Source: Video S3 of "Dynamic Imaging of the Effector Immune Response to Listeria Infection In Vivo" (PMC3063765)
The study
The authors use intravital confocal microscopy of the spleen of living, anaesthetised mice, with blood flow maintained, to follow bacteria and immune cells in the subcapsular red pulp during infection with Listeria monocytogenes (Lm).

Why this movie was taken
It compares the tissue without infection and at 24 and 48 hours post infection (p.i.) with 2.5×10^4 Lm-RFP. The mice are CD11c-EYFP and LysM-EGFP double transgenics. Red: Lm-RFP, bacteria expressing TagRFP from the actA promoter, which is switched on only once they enter the host cell cytosol. Green: CD11c-EYFP+ dendritic cells. Blue: LysM-EGFP+ myelomonocytic cells (neutrophils and monocytes). The conditions are separate clips shown one after another, with title cards; the colour key is at the right. White circles, a dotted circle and an arrow are added by the authors. A clock is printed in the 48-hour clip (14 min 30 s in its last frame); the methods give 30 s between frames for time-lapse series. Scale bar in the 48-hour clip 100 µm.

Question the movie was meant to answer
Where are the bacteria, dendritic cells and myelomonocytic cells relative to one another, how do they move, and does this differ between the three conditions?

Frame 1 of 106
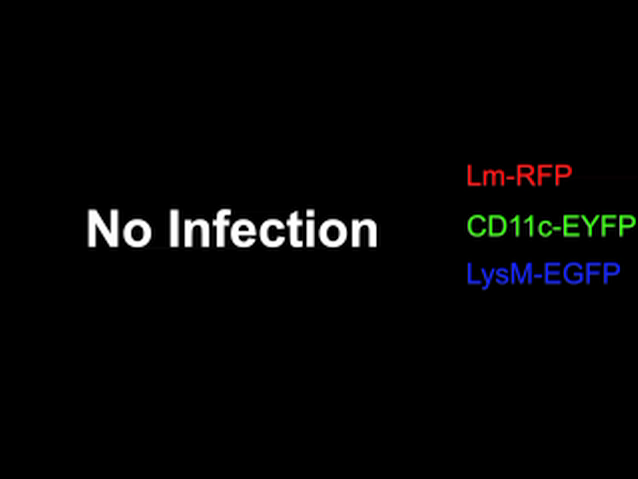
The system is the subcapsular red pulp of a living mouse spleen, where blood leaves open-ended vessels, percolates through a mesh of reticular cells and macrophages, and re-enters the circulation through venous sinuses. This filter brings blood-borne microbes into contact with phagocytes. Two populations are labelled here: dendritic cells, reported by CD11c-EYFP, which sample antigen and can present it to T cells, and myelomonocytic cells, reported by LysM-EGFP, mainly neutrophils and monocytes, which patrol and can be recruited to kill bacteria. Some macrophages may carry either reporter, so neither marks a perfectly pure lineage.

Listeria is known to escape the phagosome with listeriolysin O, then use ActA to polymerise host actin and spread from cell to cell. Because TagRFP is driven by the actA promoter, Lm-RFP signal should report bacteria that have reached the cytosol, and bacteria still outside cells or in phagosomes would be largely unseen.

The experiment asks how infection rearranges these cells and changes their movement. The title card announces the uninfected baseline and no tissue is visible yet, so cell positions and motility cannot be judged. With no bacteria given, any signal in the Lm-RFP channel in this clip would have to be background, such as autofluorescence.

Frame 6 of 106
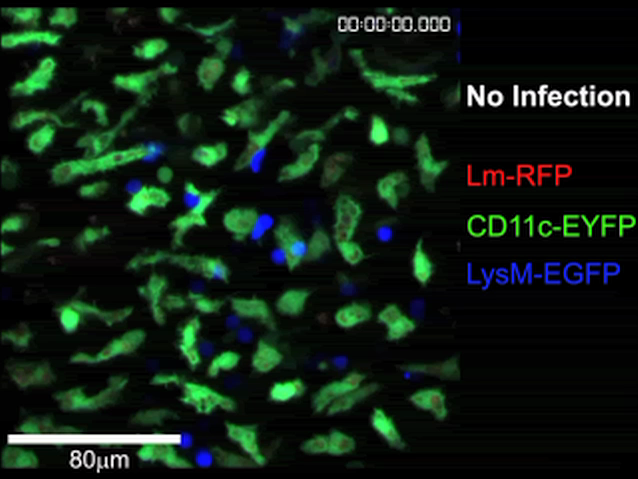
In the uninfected red pulp, CD11c-EYFP+ cells form a dense, dispersed network with no focal clusters. Many are elongated or branched, about 15-45 µm long, with fine processes and gaps between neighbours. Spacing like this probably lets them sample blood percolating through the mesh over a large surface. Their number and shape suggest that some red-pulp macrophages may also carry the reporter.

LysM-EGFP+ cells are far fewer, scattered singly or in twos and threes. Most are compact and round, about 8 µm across, as expected for neutrophils or monocytes in transit, while a few are elongated, perhaps crawling or squeezed between neighbours. Several abut dendritic cells, but in tissue this crowded that could be chance, and apparent double signal may come from overlap in depth.

The faint specks in the Lm-RFP channel inside dendritic cells cannot be bacteria, so they are probably autofluorescent lysosomal material. The clock reads zero, so this view sets the baseline arrangement but not motility.

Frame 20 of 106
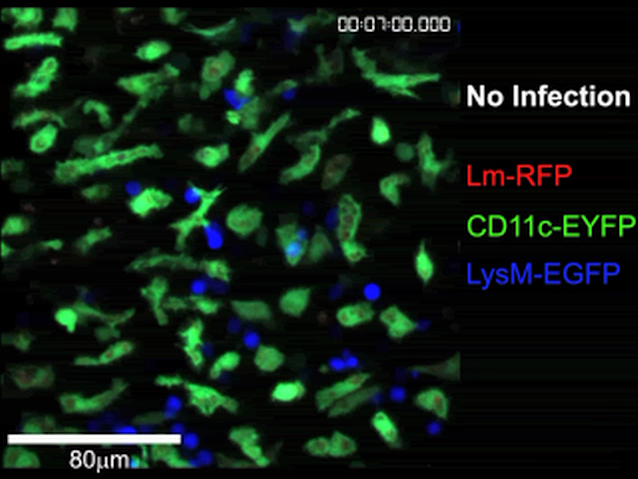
Without infection, the two populations behave differently: CD11c-EYFP+ cells form a nearly stationary network while many LysM-EGFP+ cells patrol through it in runs and stops. Over 7 minutes most dendritic cells keep their positions and overall shapes, as expected of resident cells anchored to the reticular mesh that sample what passes. One small, round, dim EYFP+ cell does seem to move, so the population may be mixed.

One elongated LysM-EGFP+ cell (or tight pair) leaves a rounded dendritic cell, lingers about 3 minutes against the end of a long one, then turns and reaches a branched one, a path of roughly 45 µm at about 7 µm/min. Its turning and shape change fit actin-driven crawling better than carriage by blood. Another leaves a dendritic cell's side and covers about 34 µm in 1.5 minutes, roughly 22 µm/min, perhaps helped by local flow, then rests for at least 4 minutes. Others hold still throughout, including one beside the branched cell's tip and one or two overlapping a dendritic cell, perhaps adhering.

LysM-EGFP+ cells become slightly more numerous by the end but form no lasting large cluster, so this is probably ordinary traffic through blood or depth.

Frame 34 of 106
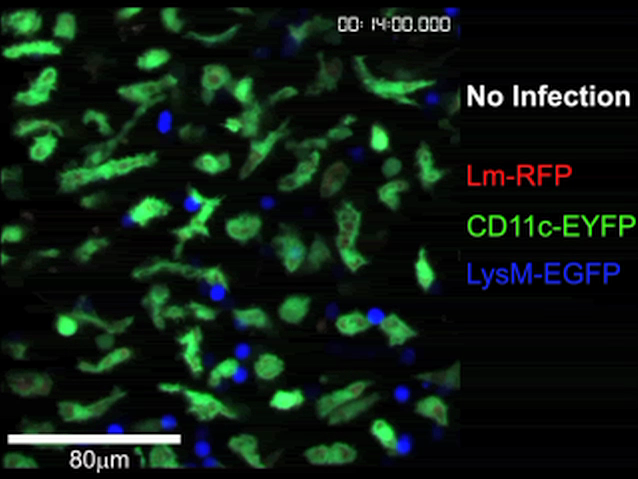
The uninfected red pulp stays in its baseline state of a fixed dendritic network with myelomonocytic cells alternating between crawling and arrest. Up to 14 minutes the CD11c-EYFP+ cells keep their places, flexing only at their edges, which strengthens the case for anchored residents.

Long contacts can end abruptly. Two LysM-EGFP+ cells that had overlapped one dendritic cell slide to its edge and leave by about 10 minutes, and similar round cells appear beyond it, possibly the same ones moved by crawling or flow. Weak overlap returns later. Another LysM-EGFP+ cell (or close pair) leaves a knot of dendritic cells and crawls about 40 µm in 3.5 minutes, roughly 12 µm/min, changing shape and turning.

Arrest also begins here. One cell moves about 10 µm, then lodges between two dendritic cells for at least 4 minutes. The one at the branched cell's tip still holds on, whereas the crawler that had reached that cell shrinks against it and is gone by 10 minutes, probably slipping out of the plane. Contacts therefore vary in duration, probably through integrin adhesion or physical confinement, and need not mean signalling.

LysM-EGFP+ cells fall back to about their starting number, so the earlier rise looks like turnover rather than accumulation.

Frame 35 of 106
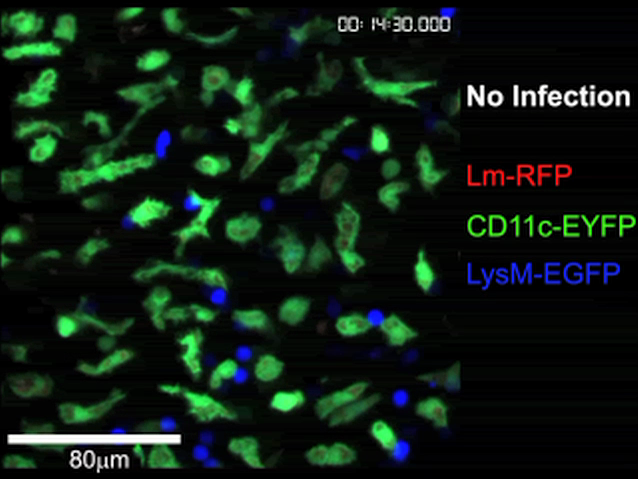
Over 30 seconds the uninfected tissue keeps its steady state: CD11c-EYFP+ cells hold position while one LysM-EGFP+ cell (or tight pair) makes a fast crawling step. It advances about 10 µm, roughly 20 µm/min if sustained, and its body bends and narrows at the front as it reaches the end of the long dendritic cell. This probably reflects actin-driven protrusion and actomyosin contraction as it squeezes through the mesh. Neutrophils reach such speeds in other tissues, but one step cannot identify the cell type or exclude a push from local blood flow.

A dimmer LysM-EGFP+ cell stretches with little net movement, whereas the cells at the branched dendritic cell's tip and lodged between two dendritic cells stay put. Crawling and arrest thus coexist within tens of micrometres, so arrest is probably set locally, cell by cell. No lasting swarm forms, giving the baseline against which infection can be judged.

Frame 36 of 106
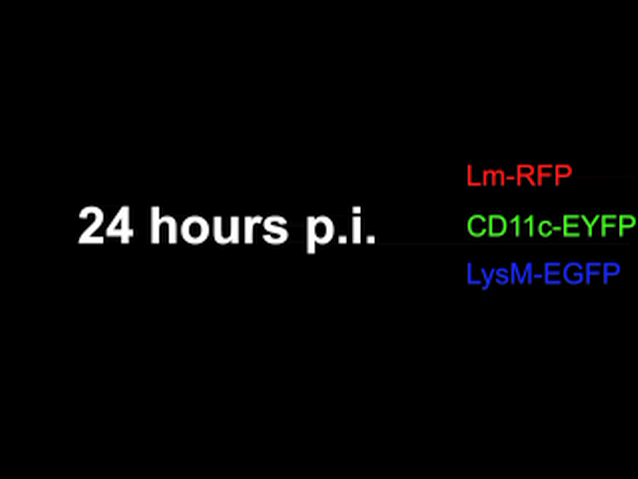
The uninfected clip ends with the dendritic network in place and LysM-EGFP+ cells still scattered among it. The title card now moves to 24 hours after infection, with no tissue in view, so it shows no response yet. This is a separate recording, so cells cannot be followed across the gap, and only their arrangement and behaviour can be compared.

From other work, a day is long enough for Listeria to leave the phagosome, replicate in the cytosol and begin spreading, while infected cells release cytokines and chemokines. Neutrophils are recruited, and CCR2-dependent release of monocytes from bone marrow feeds the spleen. Some recruited monocytes gain CD11c, which could blur the two reporters.

If infection is focal here, Lm-RFP should exceed the autofluorescent specks seen at baseline, and LysM-EGFP+ cells should gather and probably slow around it. Unchanged scattered traffic would argue against strong local recruitment.

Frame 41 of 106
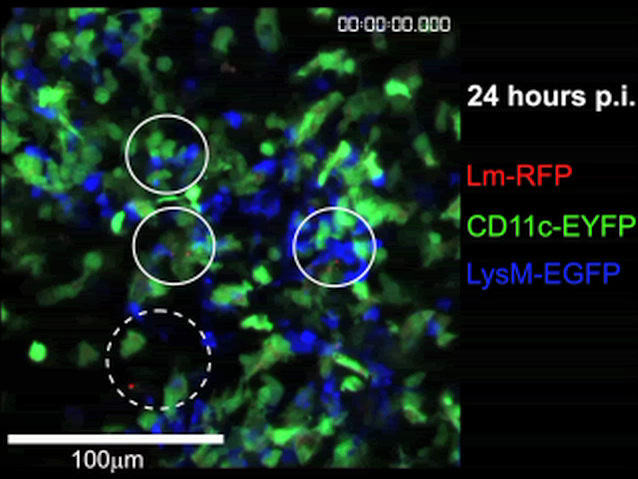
By 24 hours, myelomonocytic cells are far more numerous than at baseline and have gathered in patches, which fits recruitment into the infected red pulp, though a different mouse or field could add to the contrast. In the densest circled focus, LysM-EGFP+ cells merge into a mass around Lm-RFP specks and a dim CD11c-EYFP+ cell. Infected cells probably release chemokines, and arriving neutrophils may amplify the signal.

Tiny Lm-RFP specks, about 1-3 µm, would fit one or a few cytosolic bacteria, but the faintest resemble baseline autofluorescence. Two lie among dim CD11c-EYFP+ cells in another circle with only a few LysM-EGFP+ cells, and the upper circle shows no convincing bacterium. The clearest speck, in the dotted circle, has almost no LysM-EGFP+ cells beside it, so recruitment is uneven: that site may be newer or signal less.

Many CD11c-EYFP+ cells look rounder and clumped, perhaps through activation or newly arrived cells. The clock reads zero, so arrest cannot yet be judged.

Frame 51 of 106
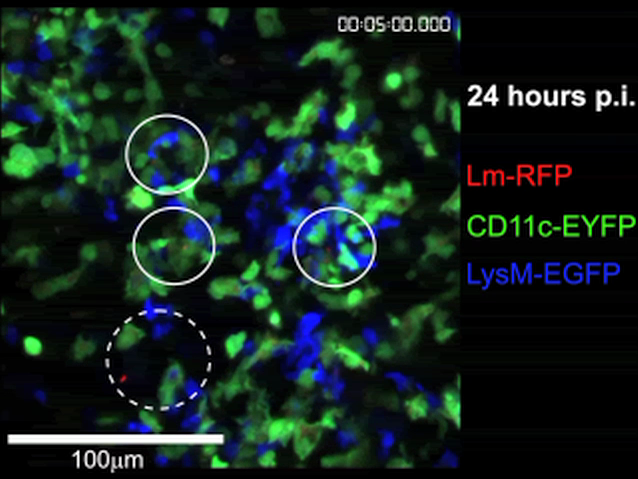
At 24 hours the infected red pulp keeps its patches of myelomonocytic cells while the cells within them shift and probably exchange. Over 5 minutes LysM-EGFP+ cells stay massed around the densest focus, but many elongate and rearrange, and bright CD11c-EYFP+ cells occupy more of its centre. Clustering here therefore does not mean full arrest. Probably chemokines and adhesion hold cells locally while they search. Faint Lm-RFP specks persist in that focus and in the middle circle, where a LysM-EGFP+ cell overlaps briefly and then disappears.

Several compact CD11c-EYFP+ cells near the foci now change shape and position, unlike the fixed baseline network. They may be newly arrived or activated cells.

The dotted-circle bacterium shifts about 5 µm, but its neighbours drift almost as far, giving no evidence of rapid ActA-driven motility. One LysM-EGFP+ cell crawls past at about 12–14 µm/min without turning toward it, and none reaches it, so any attractant signal there is probably weak.

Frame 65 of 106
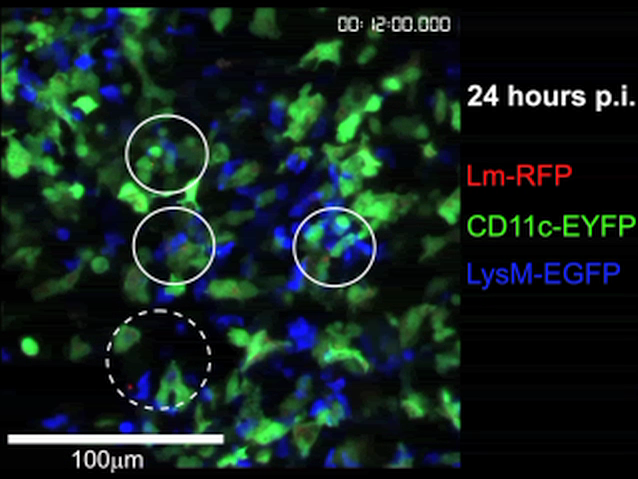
By 24 hours the infected foci hold a standing population of myelomonocytic cells whose members keep moving. LysM-EGFP+ cells still surround the densest focus, mixed with compact CD11c-EYFP+ cells.

The isolated bacterium is now contacted. A LysM-EGFP+ cell appears against it at 6 min, and within that 30 s the Lm-RFP speck falls to about 40% of its brightness and blurs. From 7 to 9 min speck and cell shift together by about 8 µm, roughly 4 µm/min. That approaches the 4–6 µm/min measured for actin-propelled Listeria in egg extract (PMC2699634), but the shared path makes pushing or carriage likelier. The cell moves off by about 10 min and leaves the speck behind, with another dimmer cell nearby; by 12 min brightness has recovered to about 65%. Partial recovery fits a shift in depth and argues against killing, while uptake remains unproven.

Some CD11c-EYFP+ cells clearly migrate. One crawls about 35 µm at 5–6 µm/min and by about 11 min presses against the dendritic cell inside the dotted area, staying beside it. A pair moves more slowly to join an elongated, stationary cell. They are probably recruited or mobilised cells, unlike the anchored network.

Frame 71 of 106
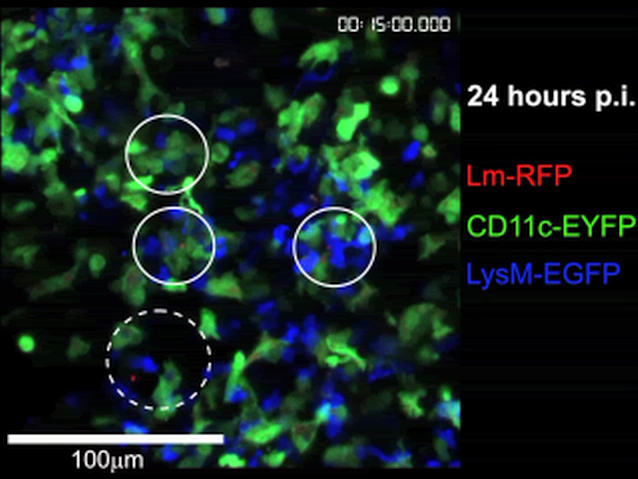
The densest focus keeps exchanging its members: dendritic and myelomonocytic cells share its centre at 12 min, but by 14.5–15 min CD11c-EYFP+ cells lie mainly along its upper side and LysM-EGFP+ cells fill much of the core around the faint Lm-RFP specks. LysM-EGFP+ cells occupied about as much of the core at the start and around 8 min, with dips between, so this looks like fluctuation rather than steady replacement. Cells trade places within a lasting cluster, probably held by local chemokines and adhesion, although movement in depth could contribute.

The pair of CD11c-EYFP+ cells that joined the elongated cell has come apart. One crawls about 15 µm to the edge of the dotted area at roughly 5 µm/min, and the other slides more slowly off the far end, while the elongated cell stays anchored. Such brief contacts fit mobile cells searching past a resident one.

The isolated bacterium persists and shifts about 4 µm as LysM-EGFP+ cells move around it without lasting arrest. Its Lm-RFP signal dips and then climbs to about three quarters of its earlier level, so there is no sign of clearance, though one bacterium cannot represent the infection.

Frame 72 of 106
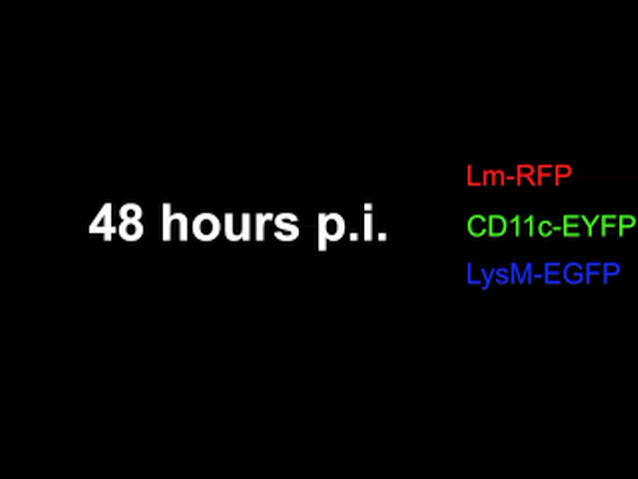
The 24-hour clip ends with the infected red pulp still holding LysM-EGFP+ cells around faint Lm-RFP specks in the densest focus, while the isolated bacterium remains visible and uncleared. The movie now moves to 48 hours with a title card, so no tissue response can be read yet, and cells cannot be followed into this separate recording.

From other work, Listeria multiplies in the spleen over the first two to three days, before T cells dominate control. Neutrophils and monocytes restrain it meanwhile, and some recruited monocytes become CD11c+ cells making TNF and nitric oxide.

If bacteria outpace killing here, Lm-RFP should grow from single specks into clusters, reporting cytosolic replication and spread. If chemokine and adhesion signals strengthen, LysM-EGFP+ cells should pack into larger, slower foci, and dendritic cells may be displaced or arrested. Small foci with continued exchange would instead suggest containment.

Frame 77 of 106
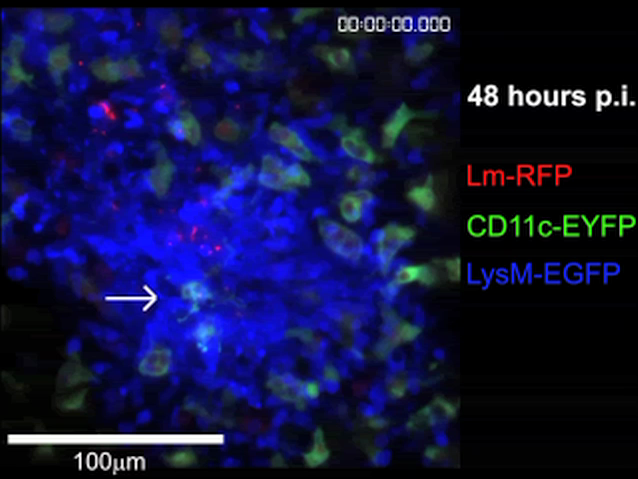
By 48 hours the infected red pulp has built a large inflammatory focus. LysM-EGFP+ cells merge into a mass roughly 100 µm across, far larger than the 24-hour patches, and many more fill the surrounding tissue. Sustained chemokine release and continued supply of neutrophils and monocytes from bone marrow probably feed it.

Lm-RFP now reports several bright dots and short rods grouped over about 25 µm inside the mass, plus a compact, bent clump about 10 µm long in a less crowded area, with a LysM-EGFP+ cell beside it. Another LysM-EGFP+ cell, pressed to a dendritic cell outside the core, overlaps a single Lm-RFP speck, perhaps an infected phagocyte. This fits cytosolic replication and local spread, so recruitment has not sterilised the tissue, though killing may still be limiting growth.

CD11c-EYFP+ cells mostly border the mass, many of them broad or rounded. Displacement, death or loss of reporter could explain their scarcity inside. The arrowed cell and its neighbour within the mass carry mixed signal and fine processes or fragments: perhaps trapped dendritic cells, monocyte-derived CD11c+ cells, or overlap with LysM-EGFP+ cells. The clock reads zero, so motility is unknown.

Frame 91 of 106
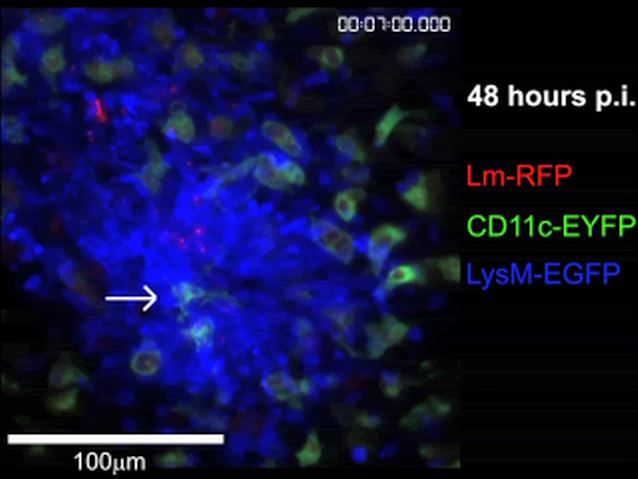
The large inflammatory focus holds together over 7 minutes, with myelomonocytic cells packed in its core and looser, changing traffic at its rim. LysM-EGFP+ cells keep the mass near its original extent, and crowding hides individual paths, so the core looks held but full arrest is unproven. At the border, LysM-EGFP+ cells come into view between large CD11c-EYFP+ cells that keep their places apart from a shared drift of about 4 µm. These dendritic cells are thus settled like the baseline network, unlike the crawlers at 24 hours, although one small bright cell fades, perhaps leaving the plane.

The LysM-EGFP+ cell overlapping an Lm-RFP speck stays pressed to its dendritic cell throughout, so some contacts last even outside the core. The arrowed cell and its neighbour stay in place but remodel: the first thins and keeps a fine, branched process, while the second loses the bright fragments beneath it. They could be trapped, probing cells or cells being damaged.

Lm-RFP dots persist in the mass, somewhat fewer and rearranged by a few micrometres. The outlying clump straightens but stays about 10 µm long, and one dot outside the core wanders about 8 µm relative to its neighbours. Depth shifts or host-cell movement could explain this, so neither killing nor spread is shown.

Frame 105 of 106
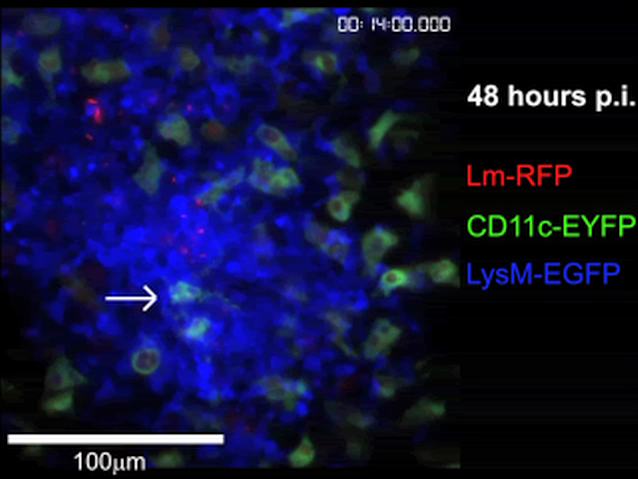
By 48 hours myelomonocytic cells remain massed around cytosolic Listeria that they have not visibly cleared, but the crowd is not fixed. From 7 to 14 minutes the dense LysM-EGFP+ area loosens and shrinks by roughly an eighth to a quarter while CD11c-EYFP signal stays steady, so some cells probably disperse or leave the plane, though EGFP bleaching may add. At the rim, the LysM-EGFP+ cell carrying or overlying an Lm-RFP speck stays against its dendritic cell until about 12 min, then fades together with the speck, probably by leaving the plane. Others uncover an elongated CD11c-EYFP+ cell at the border. Local chemokines and adhesion probably retain cells without fixing each one.

The bordering CD11c-EYFP+ cells otherwise only drift together by about 3 µm. The arrowed cell broadens again and its neighbour stays compact, so reversible remodelling by living cells now looks likelier than progressive damage.

Lm-RFP dots persist in the core. The outlying clump separates by about 10 min into two pieces, roughly 4 and 6 µm long, within much the same length. One dot outside the core travels about 13 µm past a dendritic cell, averaging 2 µm/min, slower than the 4–6 µm/min of actin-propelled Listeria in egg extract (PMC2699634); a host cell may carry it. Compared with baseline, infection has turned scattered patrolling into sustained local crowding.

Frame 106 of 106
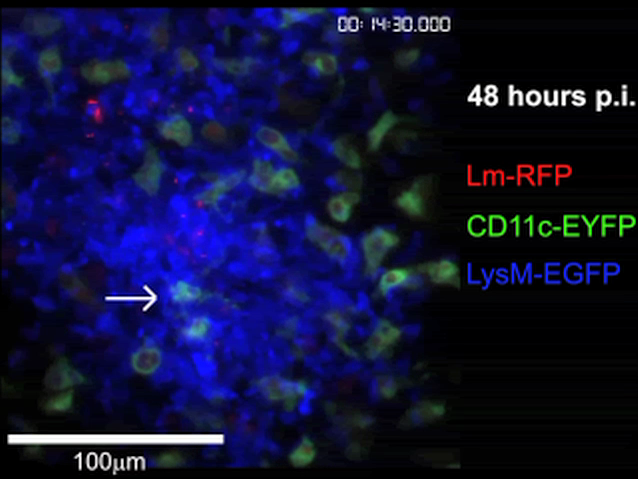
Over these last 30 seconds, myelomonocytic cells stay crowded in the 48-hour focus while individual cells keep changing shape at its rim. LysM-EGFP+ signal that lay over an elongated CD11c-EYFP+ cell now sits mainly along its margin and far end, uncovering the cell body. Nearby, another LysM-EGFP+ cell appears to switch from lying crosswise to standing lengthwise within a few micrometres. Active cytoskeletal remodelling with little net travel probably explains this, as cells squeeze past anchored neighbours, although an exchange of cells is possible in such crowding.

The CD11c-EYFP+ cells, including the arrowed cell and its neighbour, hold position. Lm-RFP dots in the core and rods in the outlying clump shift by only about 1-2 µm, below typical actin-propelled movement in culture, so bacteria persist without visible spread or clearance.

Across the three clips, a sparse patrol becomes small foci with mobile dendritic cells, then a crowded mass bordered by settled ones. These separate recordings show association, not that crowding contains the infection.

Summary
The splenic red pulp filters blood through a resident mesh and calls in mobile phagocytes when bacteria take hold. Uninfected (0–14.5 min), CD11c-EYFP+ cells form a nearly fixed network, while sparse LysM-EGFP+ cells alternate between arrest and crawling at about 7–12 µm/min, with short runs above 20. At 24 hours (0–15 min), LysM-EGFP+ cells cover roughly six times more of the field and gather in patches, the densest around faint Lm-RFP specks. That patch lasts while LysM-EGFP+ and CD11c-EYFP+ cells repeatedly trade its centre. Some compact CD11c-EYFP+ cells crawl. At 48 hours (0–14.5 min), LysM-EGFP+ cells form a mass roughly 100 µm across around grouped Lm-RFP dots, and mostly stationary CD11c-EYFP+ cells border it. Chemokines and adhesion probably hold this mass, whose rim keeps changing and whose dense area loosens somewhat. Lm-RFP persists, so the crowd has not visibly cleared cytosolic bacteria, though it may restrain their growth.

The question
The movie answers partly: clearly for arrangement, less so for movement. Without infection, sparse LysM-EGFP+ cells patrol among anchored CD11c-EYFP+ cells (frames 6–35). At 24 hours, both cell types mix around small foci, where LysM-EGFP+ cells stay grouped but mobile and some CD11c-EYFP+ cells migrate, while a clear isolated bacterium is contacted only from 6 min (frames 41–71). At 48 hours, LysM-EGFP+ cells surround bacteria in a large mass, with CD11c-EYFP+ cells mainly at its edge and nearly still (frames 77–106). Bacteria mostly stay near their host tissue, apart from one 24-hour speck that shifts with a LysM-EGFP+ cell and one 48-hour dot that travels about 20 µm. Crowding hides individual tracks in the core, so arrest is unproven. Each condition is one clip, so mouse and field variation cannot be separated from infection.

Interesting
First, some compact CD11c-EYFP+ cells crawl at about 5–6 µm/min at 24 hours, one of them about 35 µm to a dendritic cell beside the isolated bacterium, whereas most are fixed in the other clips. They could be recruited cells or activated residents. I am fairly sure of the movement, not of their origin. Photoconverting resident cells before infection, or using CCR2-deficient mice, would help separate these.

Second, contact with a LysM-EGFP+ cell changes the isolated 24-hour bacterium without removing it. Its Lm-RFP signal falls to about 40% as the cell arrives at 6 min, the two shift together by about 8 µm, and the signal recovers to about three quarters after the cell leaves. Displacement in depth fits best; brief carriage or uptake is possible. I am confident of the dimming and shared movement, less of the cause. Three-dimensional imaging with a host-cell membrane label and a bacterial viability reporter would test this.

Third, two mixed-signal cells within the 48-hour mass stay put and remodel. They may be trapped dendritic cells or monocyte-derived CD11c+ cells, but overlap in depth remains possible. Confidence is low. Optical sectioning, spectral unmixing and Ly6C or MHC-II staining would help.

